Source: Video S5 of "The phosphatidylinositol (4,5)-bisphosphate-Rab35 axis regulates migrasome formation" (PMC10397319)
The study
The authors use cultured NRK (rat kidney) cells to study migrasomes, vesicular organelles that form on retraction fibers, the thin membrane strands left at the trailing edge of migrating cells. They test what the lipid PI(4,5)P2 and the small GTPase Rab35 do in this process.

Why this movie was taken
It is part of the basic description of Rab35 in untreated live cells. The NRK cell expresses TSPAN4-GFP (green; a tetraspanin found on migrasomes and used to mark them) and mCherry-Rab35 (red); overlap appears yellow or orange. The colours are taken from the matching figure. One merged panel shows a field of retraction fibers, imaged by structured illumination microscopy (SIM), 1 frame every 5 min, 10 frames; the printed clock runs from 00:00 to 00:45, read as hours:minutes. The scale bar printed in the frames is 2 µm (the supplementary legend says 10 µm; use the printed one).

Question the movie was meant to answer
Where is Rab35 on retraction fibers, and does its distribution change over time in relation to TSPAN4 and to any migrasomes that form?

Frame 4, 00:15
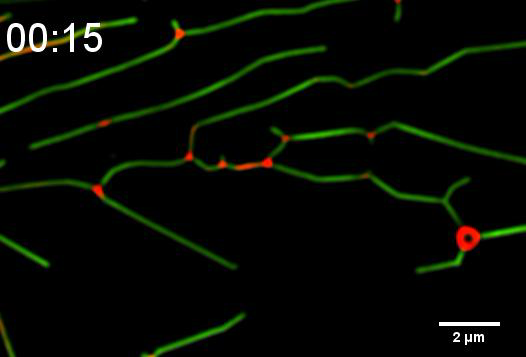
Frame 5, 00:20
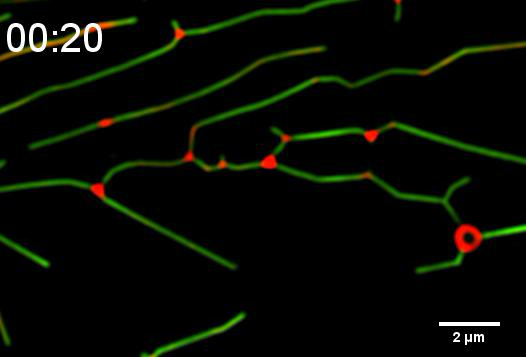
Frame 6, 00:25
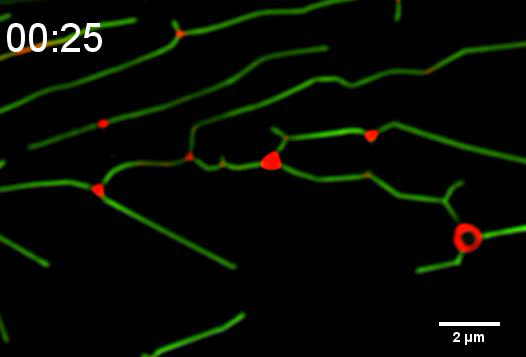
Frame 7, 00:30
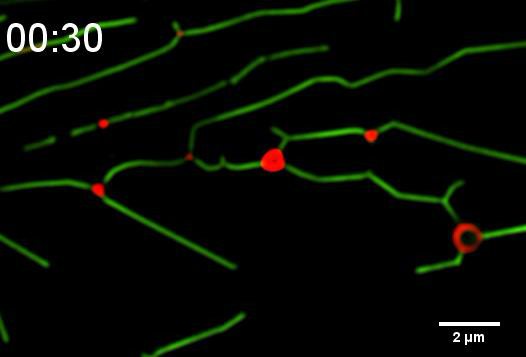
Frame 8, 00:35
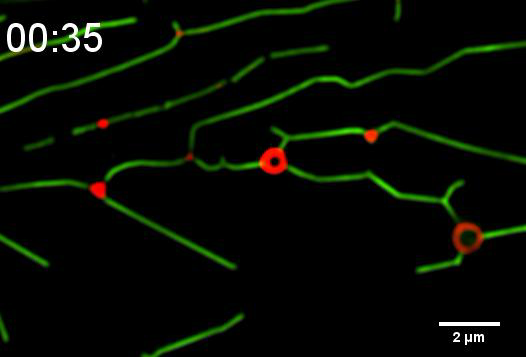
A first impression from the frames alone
Rab35 leaves a formed vesicle unevenly while the vesicle keeps its size. Seen: the lower right vesicle has a bright Rab35 ring in frames 4-6, dims on one part of the rim in frame 7, and is only a faint rim by frames 9-10, still round, attached and about 1 µm across. The central vesicle starts a similar uneven fade in frame 10. In frames 7 and 9 the central body stays bright while the lower right one dims, so uniform bleaching cannot explain it. Established: Rab GTPases leave membranes after GTP hydrolysis, and Rab35 can bind PI(4,5)P2. Inference: Rab35 may be an early, transient identity marker removed by a local switch (lipid consumption, a GAP, or closure of exchange with the fiber) and not needed to hold the vesicle open. The partial-rim start suggests a spreading front, perhaps from a fiber neck or an adhesion face.

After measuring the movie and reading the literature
Two migrasomes lose Rab35 after they form
In one movie, the two vesicles that reached about one micrometre filled with the protein Rab35 and then lost more than half of it within 10 to 20 minutes while keeping their size and attachment and without losing the marker TSPAN4; the cause is untested.

Cause is untested here: no movie pairs Rab35 with a lipid probe, leak marker, neutral membrane marker or z-stack, and no second Rab35 movie exists.

Migrasomes swell at branch points of retraction fibres, and the source paper shows PI(4,5)P2 bringing Rab35 to those points beforehand. What happens to Rab35 afterwards? In 2 of 2 vesicles that reached about 1 um, it falls. The lower-right vesicle's summed red drops from 1149 to 289 between frames 6 and 10; its peak was clipped, so this is a minimum. Its diameter stays at 1.05-1.11 um and its TSPAN4 signal rises, though bright red may have hidden some green before. The central vesicle falls from 974 to 422 in frames 8-10 with TSPAN4 level to slightly up. A fibre punctum and the fibres hold their red over the same period, except for a partly field-wide dip in frame 9. Counter-evidence: a small upper-right focus also loses about a third (162 to 108) without growing large, and the left focus falls about a fifth from a bright frame 8. Rab35 decline may thus not be special to finished vesicles.

The uneven fading does not support a removal front. The dim arc precedes the loss, partly recovers in frame 8, and lies where TSPAN4 is also low in the two large vesicles (correlation 0.45-0.89 in the fading frames). Tilt or sectioning is simpler. Red is more uneven than green, and the left focus lacks the shared pattern, so a small real asymmetry is not excluded.

Other movies give mixed support. In Video S1 only 1 of 5 migrasomes loses the PI(4,5)P2 probe while keeping TSPAN4; 3 hold or gain it and 1 loses both. In S2 the single migrasome loses PIP5K1A only in its final, dim frame. Fig. 1e shows a late average probe decline, slower than here. I give release through lipid loss or loss of active Rab35 about 40%, and leakage or sealing about 30%; the S1 loser lost luminal signal too.

The paper does not describe the loss. Its text ends with Rab35 puncta growing into migrasomes. Fig. 2d appears to follow the central vesicle only to 00:40, before its main fade; static Fig. 2c includes migrasomes with faint Rab35. Reviews place Rab35 before tetraspanin expansion and late TSPAN4 arrival is published. What remains new is Rab35 falling in these two vesicles. Transient Rabs on maturing vesicles are familiar, so this is a new case of a known kind. That Rab35 is dispensable for holding the vesicle open fits up to 20 minutes of kept size, but is untested.

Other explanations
1. Leak or sealing-off of an ageing vesicle, transmembrane TSPAN4 staying: about 30%. For: the S1 loser also loses luminal signal; leakage is described; a nearby fibre fragments from frame 7. Against: vesicles stay round and attached. No leak marker, so untested.
2. Focus or tilt: about 12% for the loss, and the best account of the uneven arc (same side dim in both colours in the two large vesicles). Against for the loss: TSPAN4 in the same section does not fall, fibres stay sharp. No z-stack.
3. Photobleaching: about 8%. Against: punctum and fibres hold red; fades are 15 min apart. A closed vesicle without refill could bleach faster, and clipping hides any slow start.
4. Dilution by new membrane: about 5%. Against: total, not only density, falls at constant size.
5. Display effects: about 5%. Red fluctuates by frame (2, 4, 9) and clips; green in a bright-red body may be under-shown, so the TSPAN4 rise may be overstated. Against: the left focus centre falls to 165 red in frame 9 with green still at 6, so green does not reappear automatically.
6. Spreading removal front: not supported (arc predates loss, recovers partly, shared with TSPAN4).

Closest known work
Nearest: PMC10397319 (opened, source): same system, Rab35 recruitment, and a mean late fall of the PI(4,5)P2 probe (Fig. 1e). New beyond it: Rab35 itself falls in 2 of 2 one-micrometre vesicles. PMC9950420 (opened, passages): swellings form with little TSPAN4, which comes later and stabilises them; no Rab35 in the passages returned. PMC11473597 and PMC10698254 (opened, passages): Rab35 placed in maturation before tetraspanin expansion; the former mentions rupture and leakage; passages read do not say Rab35 leaves. PMC2726762 (search abstract only): Rab21 transient on macropinosomes; same kind of event, different Rab and organelle. Seven literature searches returned no report of Rab35 leaving migrasomes; the search covers titles and abstracts only.

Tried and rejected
Half-maximum segmentation of red alone gave false shrinkage as the rim became uneven; replaced by a red+green contour. The a check ring fit drifted toward the bright arc, so its sectors were dropped. The first S1/S2 fibre masks caught only overlays and were discarded; a check shows the TSPAN4-mCherry fibre signal dimming strongly in both movies, so S1/S2 red totals are not bleach-corrected. Two discs in a check were misplaced (zeros), so the top and one branch focus have no full series. A spreading front was tested and not supported. S3 and S4 (TSPAN4 only) were not opened: no Rab35 or lipid signal.

